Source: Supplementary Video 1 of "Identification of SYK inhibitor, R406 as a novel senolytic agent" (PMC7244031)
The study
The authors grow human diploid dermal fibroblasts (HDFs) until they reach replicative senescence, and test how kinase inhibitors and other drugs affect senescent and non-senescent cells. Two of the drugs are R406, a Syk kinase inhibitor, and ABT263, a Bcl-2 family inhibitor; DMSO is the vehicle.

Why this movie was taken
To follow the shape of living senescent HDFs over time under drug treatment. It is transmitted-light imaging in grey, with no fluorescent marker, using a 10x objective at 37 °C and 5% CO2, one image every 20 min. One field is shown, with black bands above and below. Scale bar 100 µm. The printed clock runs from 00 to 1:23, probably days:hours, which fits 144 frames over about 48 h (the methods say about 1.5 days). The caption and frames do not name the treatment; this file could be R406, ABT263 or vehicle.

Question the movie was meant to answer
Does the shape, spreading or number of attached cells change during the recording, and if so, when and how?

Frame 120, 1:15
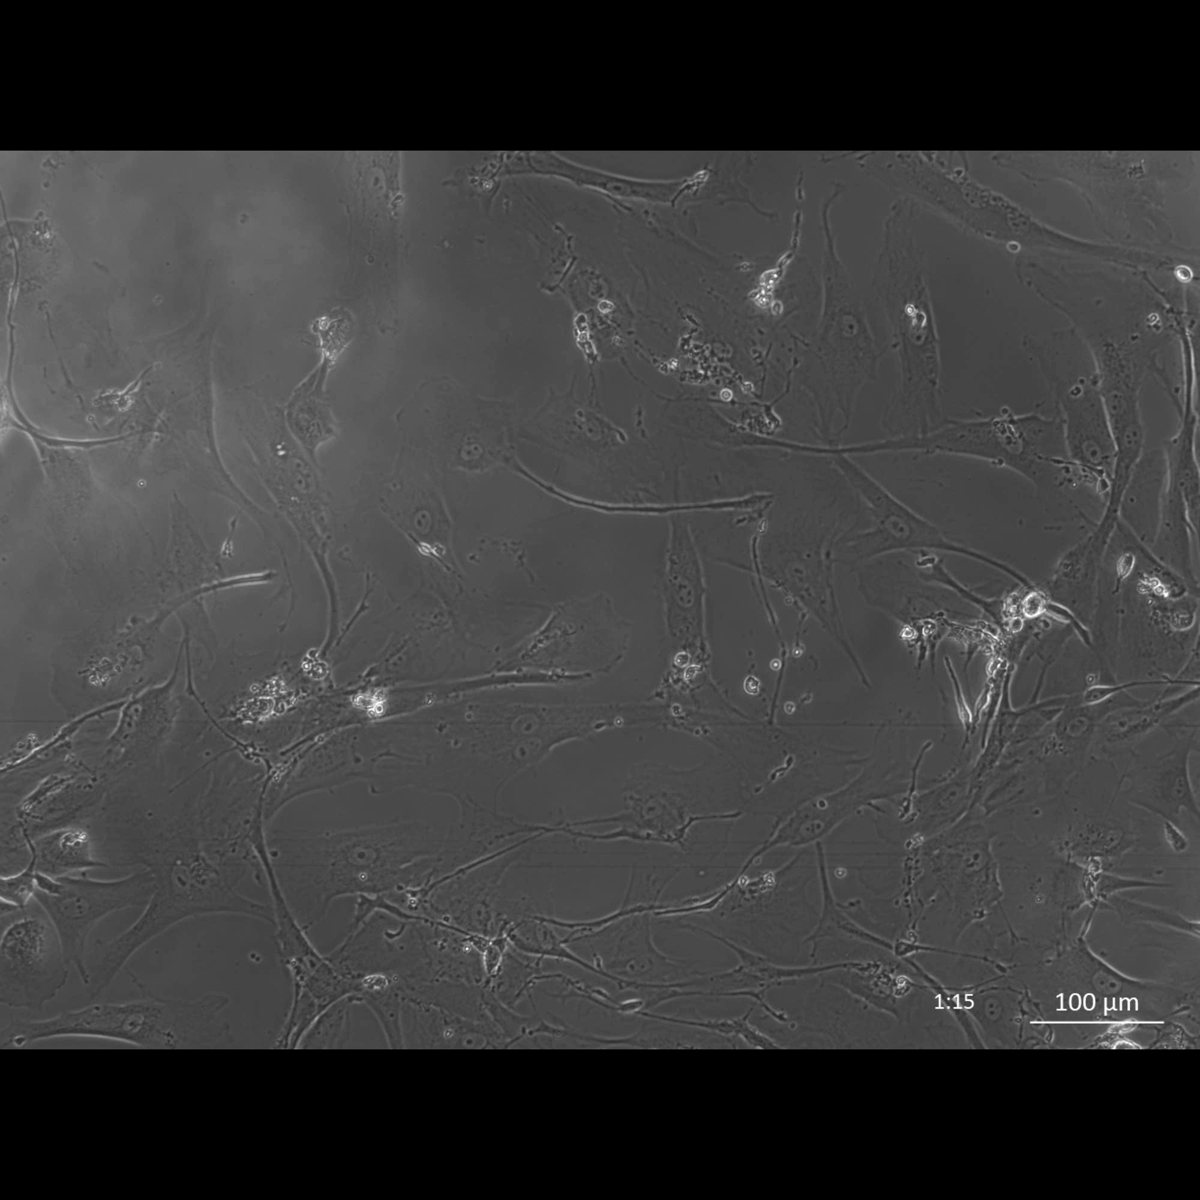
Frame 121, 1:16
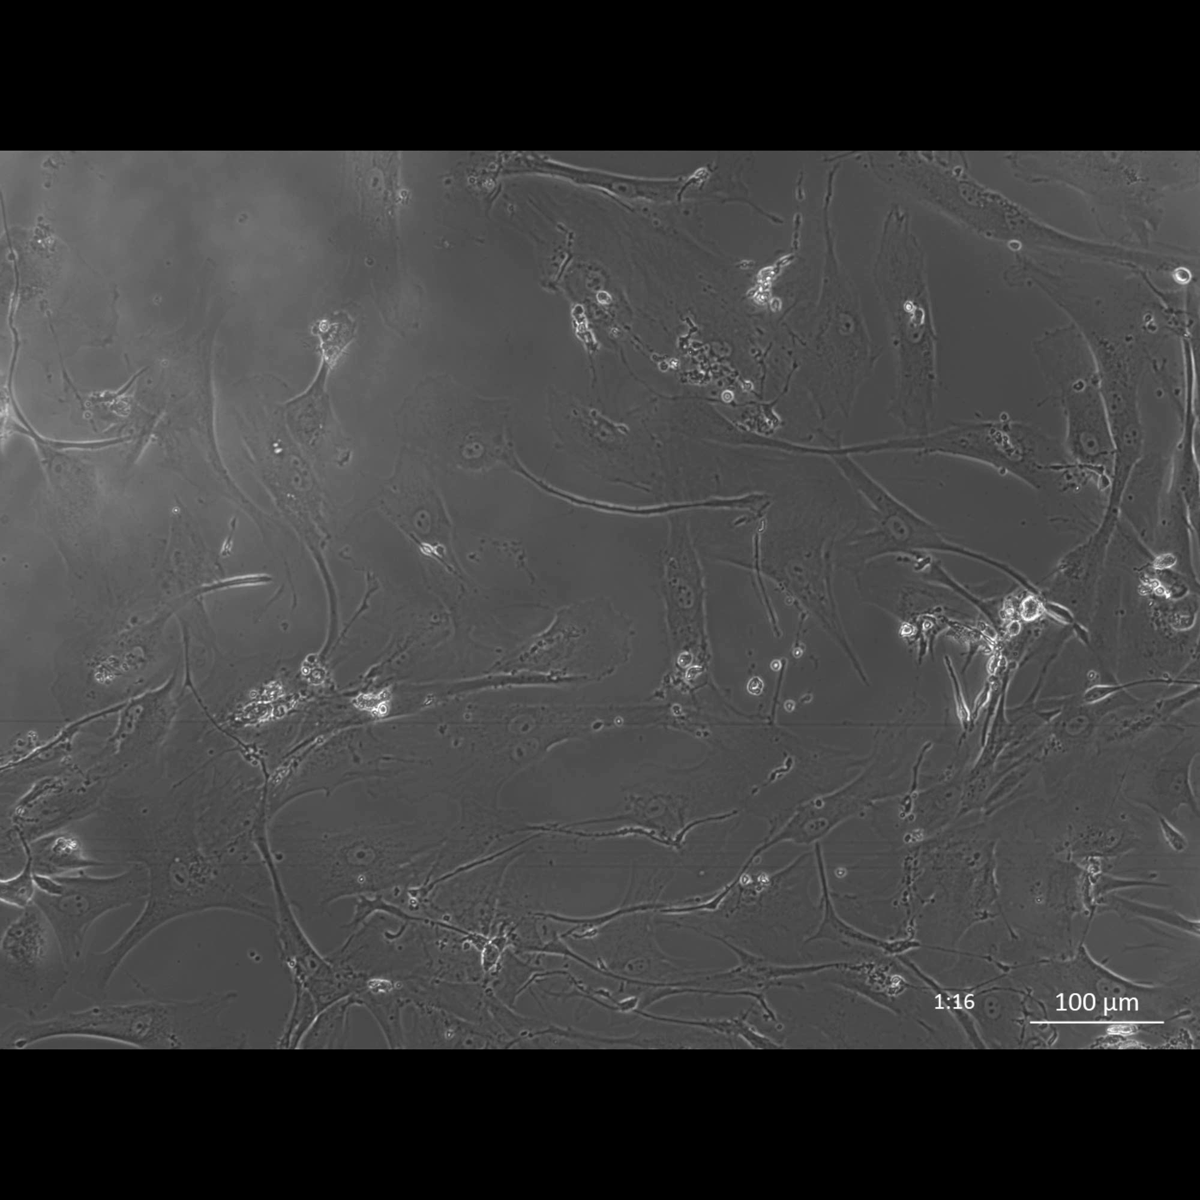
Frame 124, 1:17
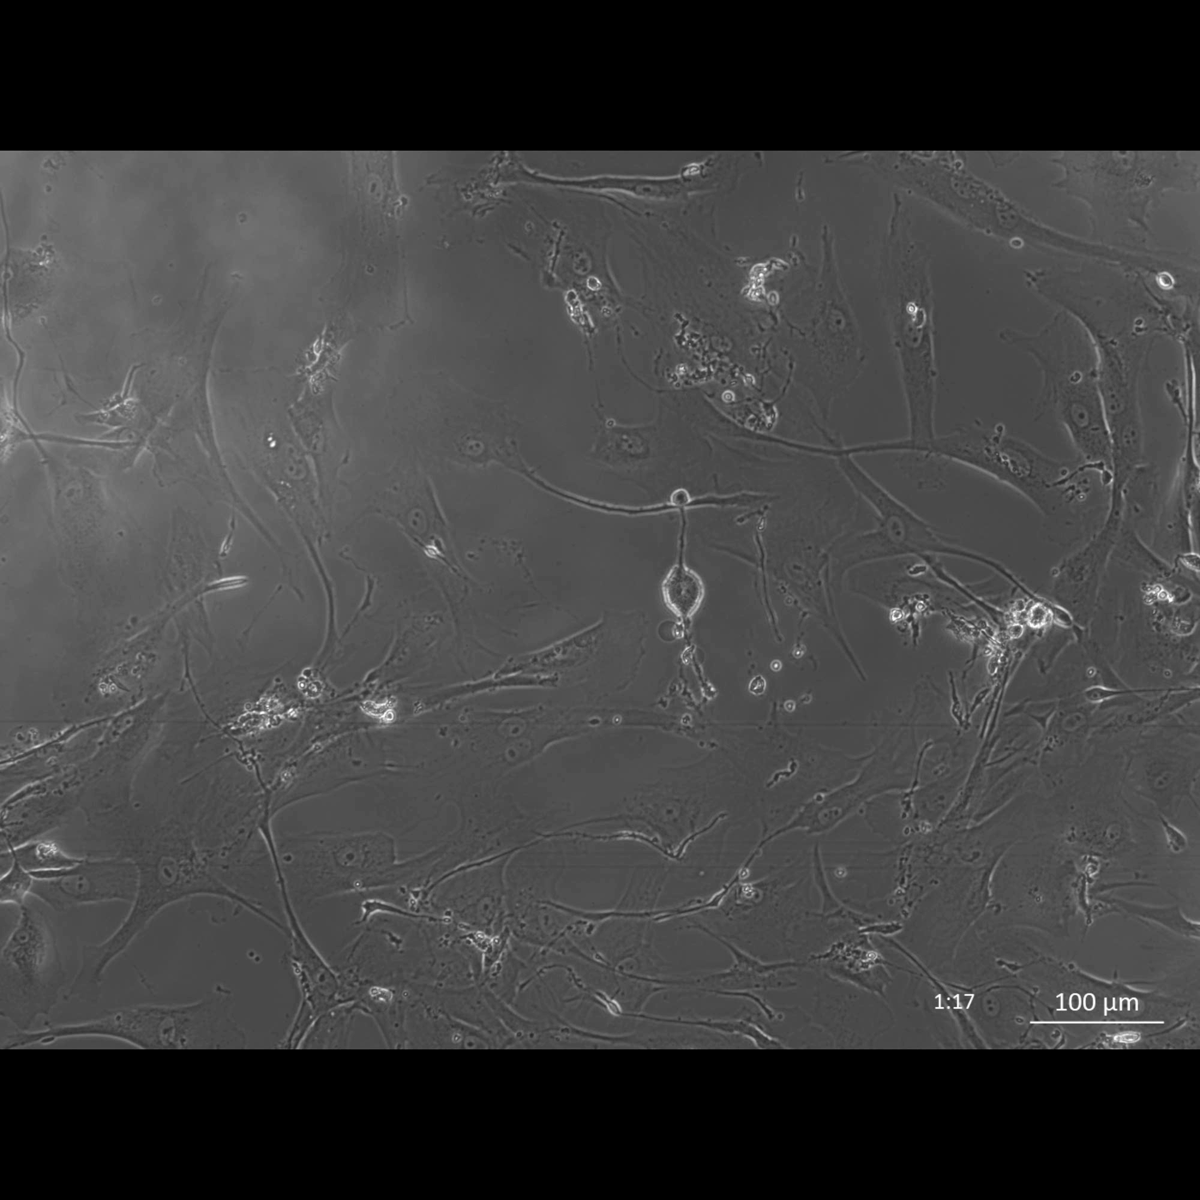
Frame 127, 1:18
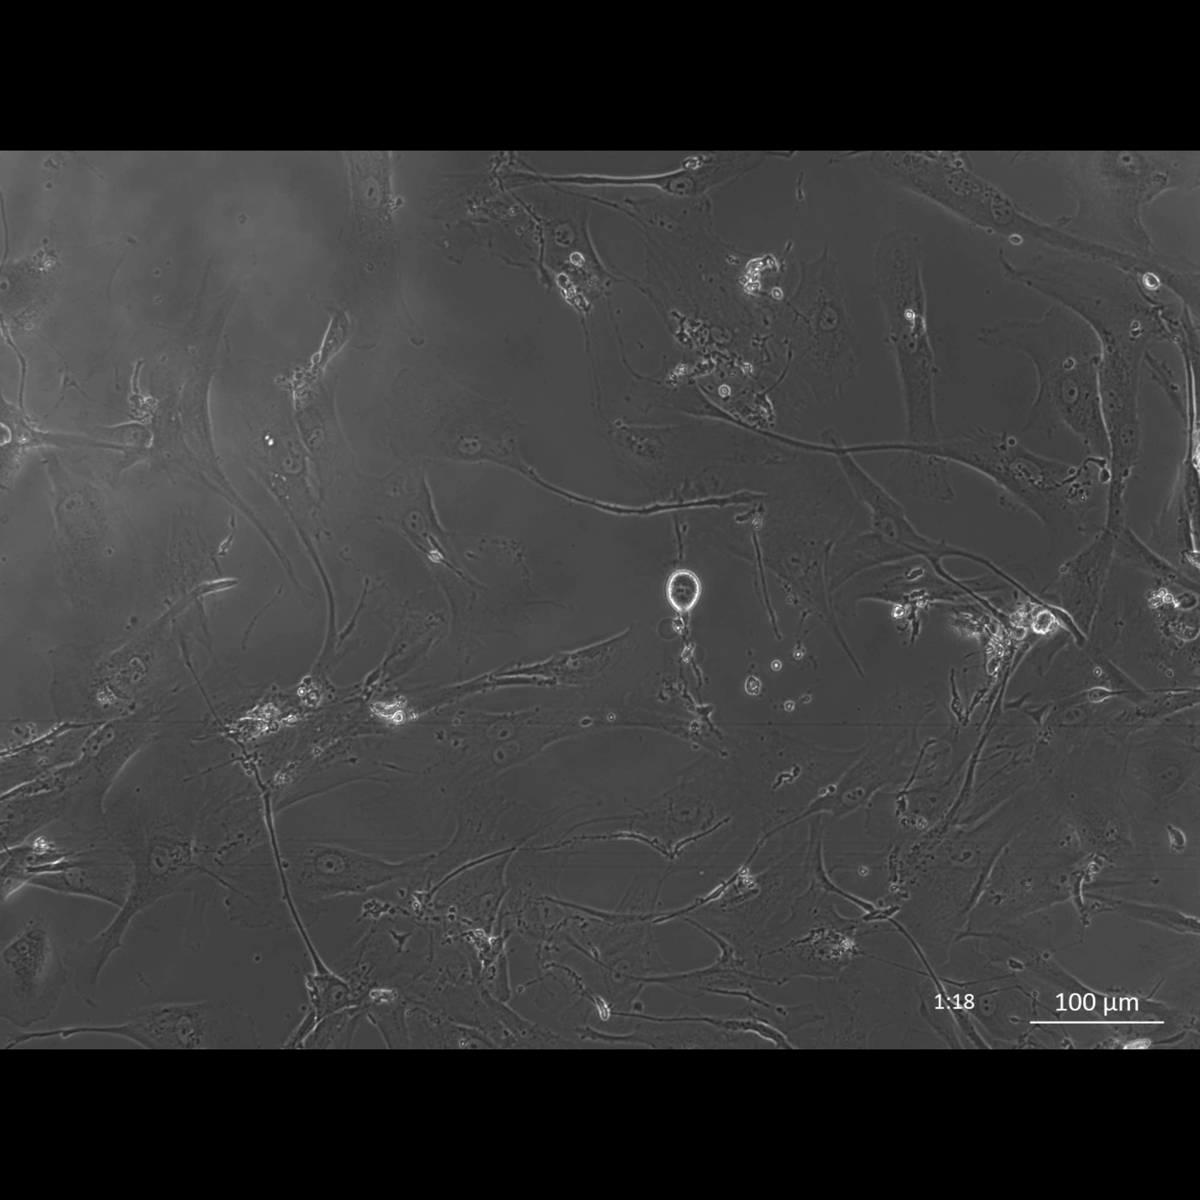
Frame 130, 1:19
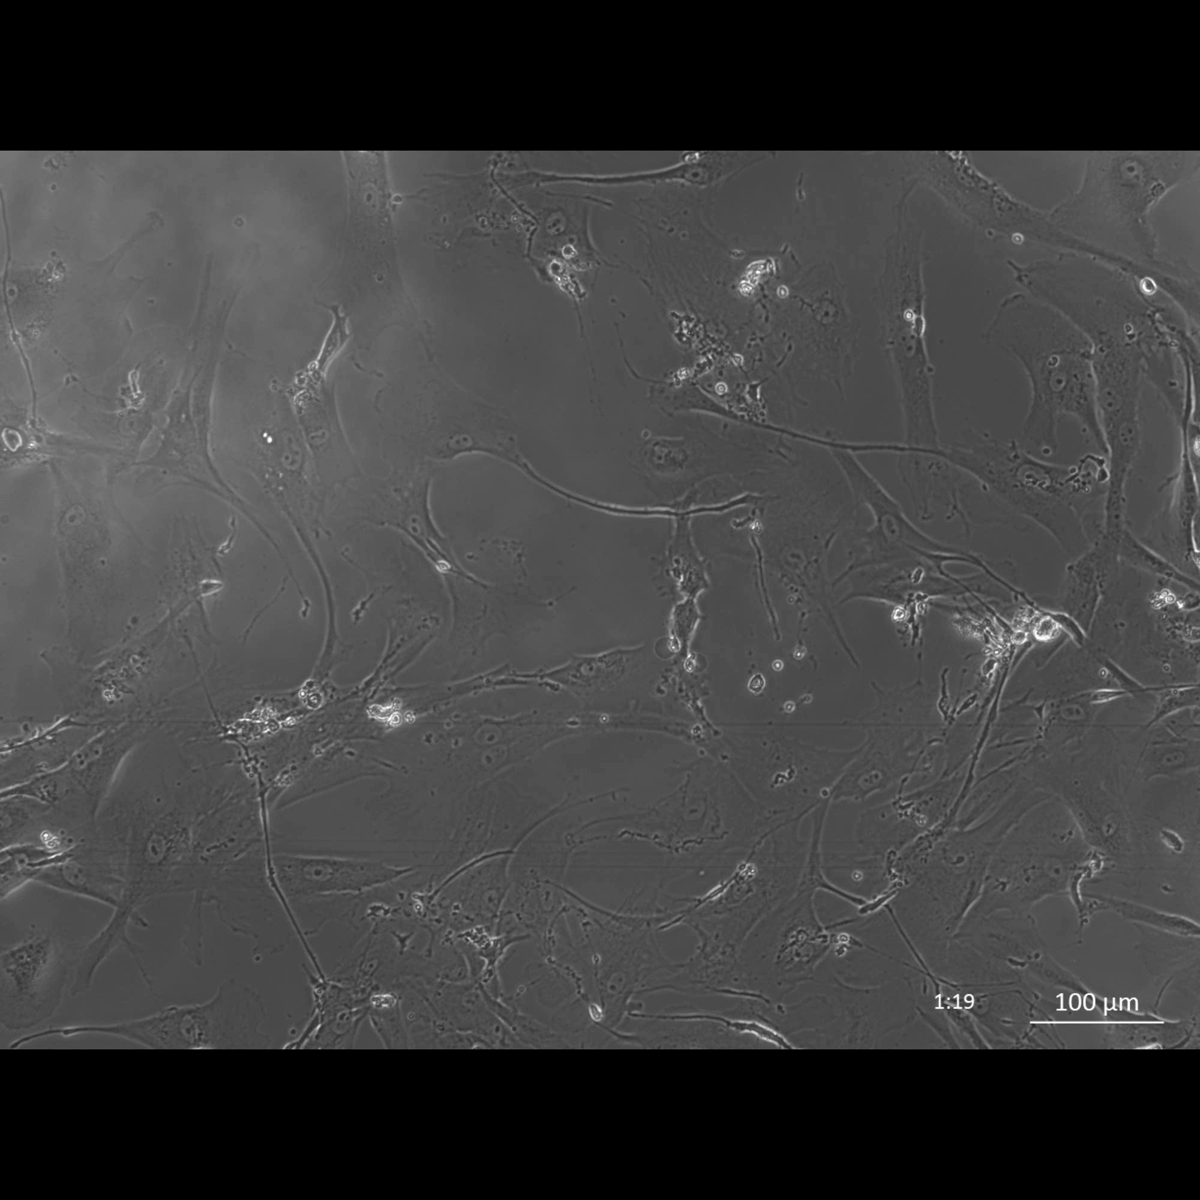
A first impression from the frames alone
A cell in a supposedly arrested culture rounds, shows a plate-like bar, splits in two and re-spreads. Seen: the nucleus is lost from view, the body becomes a smooth oval, a dark bar crosses it, and two blebbing lobes form with the split along the bar. Both lobes flatten within about 20-40 min. Established: plate, furrow in the same plane, polar blebbing and fast re-spreading are typical of mitosis, and replicatively senescent cells should not divide. Inference: at least one cell was still cycling. A minority that escapes arrest would matter for how drug effects on 'senescent' cultures are read. One event in one field gives no fraction.

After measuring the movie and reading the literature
One cell divides in a "senescent" fibroblast culture
In a skin-cell culture called senescent, one cell among roughly 30-40 in view appears to divide in two on camera, which fits the authors' definition of senescence as very slow growth of the whole population (doubling time over 14 days) rather than complete arrest of every cell.

No label proves chromosomes here, and two daughter nuclei could not be found. With that said first, one cell does what a dividing fibroblast does. Between frames 122 and 123 a flat cell pulls in its edges and its nucleus is no longer seen. It rounds up on retraction fibres, shows a dark transverse bar in 127-128, and at 129 is two blebbing lobes, split in the plane of the bar. The lobes flatten within 20-40 min, and the bright halo, which rose from 145-179 pixels to over 900, is back to 202 by frame 131. Other cells in these movies round and flatten as one body, with no bar; dying cells stay bright and blebbing. Mitosis is by far the best reading.

The count is small: one event among about 30-40 cells, 1 of 39 candidates in this movie and 0 of 77 in the other two. The search could miss divisions. Two bodies in the third movie stay round for many hours, and one becomes two-lobed; without a plate they remain undecided.

The framing is weaker than the sighting. The Methods require only a population doubling time over 14 days. At exactly 14 days, 30-40 cells would give three to four divisions in 48 h. One is fewer, which suits a slower population and does not contradict the authors' rule. Why this cell was cycling, and whether it carried senescence markers, is untested. In the text passages and figures opened, including Figs 1-3 and 5 and supplement pages 1 and 3, no division and no proliferation marker is shown.

The literature makes the finding ordinary. Ageing fibroblast populations are described as mixtures whose cells stop at different times. Ki67-positive and SA-beta-gal-positive cells coexist in human skin fibroblast cultures. The nearest paper filmed aged dermal fibroblasts dividing, with slower mitosis and more failed cytokinesis, and scored daughters for senescence markers. A stable 4N arrest in fully senescent cultures argues against easy re-entry, and favours a cell that had not yet arrested.

What is left is the 100-140 min from last visible nucleus to split, and a boundary that fades after frame 136. One cell at 20-min sampling, with no young control and no named treatment, cannot make either into a finding. The sighting shows that at least one cell in this field was probably still cycling; it does not measure how many, or whether drug effects are altered.

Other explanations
1. Rounding without division, then re-spreading: about 0.02. It occurs in these data: main (1010,789) frames 1-9 and (212,622) frames 4-9, s004 (852,642) frames 80-88; none shows a bar or split. 2. Apoptotic fragmentation: about 0.02. Dying cells become bright blebbing masses that stay bright (main 66-95, s004 54-66), while this halo returns near baseline by 131. 3. Mitosis with later failed cytokinesis: about 0.1-0.15 within the mitosis reading; the boundary fades after 136, but overlapping thin lamellae would look the same. 4. Re-entry of a truly senescent cell, or a drug effect: about 0.03-0.05; untestable here. 5. Two overlapping cells: below 0.01; one nucleus and one outline before 123.

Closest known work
Nearest: PMC6053425 (opened, passages), phase-contrast and H2B-GFP movies of dividing dermal fibroblasts from old donors, with longer mitosis, more cytokinesis failure, and daughters scored by SA-beta-gal, 53BP1 and p21. Same: mitosis in aged HDF cultures that also contain senescent cells. Differs: donor age at early passage, not replicative exhaustion. Left as new: one unlabelled example in a culture classed senescent by doubling time. PMC3281103 (opened, passages): ageing MRC5 populations as mixtures of proliferating and senescent cells with asynchronous transitions; no filmed division. PMC3413708 (opened, passages): model of proliferating, reversibly arrested and senescent fractions. PMC5472740 and PMC6660037 (opened, passages): Ki67+ and SA-beta-gal+ fractions in human skin fibroblast cultures. PMC3409679 (opened, passages), against easy re-entry: 36-60% of senescent fibroblasts have 4N DNA, with an unchanged profile over ten weeks. PMC12422821 (opened, passages): EdU used to show no proliferation in irradiated senescent cells.

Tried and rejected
Frame 99-105 cell as a second mitosis: not accepted, no plate resolved and both bodies shrink and stay bright. Bright-object search in all movies: 39, 31 and 46 candidates viewed, one plate-and-split event. Long-round cells in s004: (768,633) stays round from about frame 36 and is probably the body that becomes two-lobed at 83-84 (about 16 h; tracking has gaps), and (212,560) is round about 9 h and then blebs; no plate, so neither division nor mitotic arrest can be shown or excluded. Two daughter nuclei sought with stretched contrast: not found. Nuclear recount at frame 122: about 30 clear, lower than my first estimate of 40. Treatment: s003 shrinks early and becomes sparse, which suggests R406; main and s004 cannot be told apart as vehicle or ABT263.

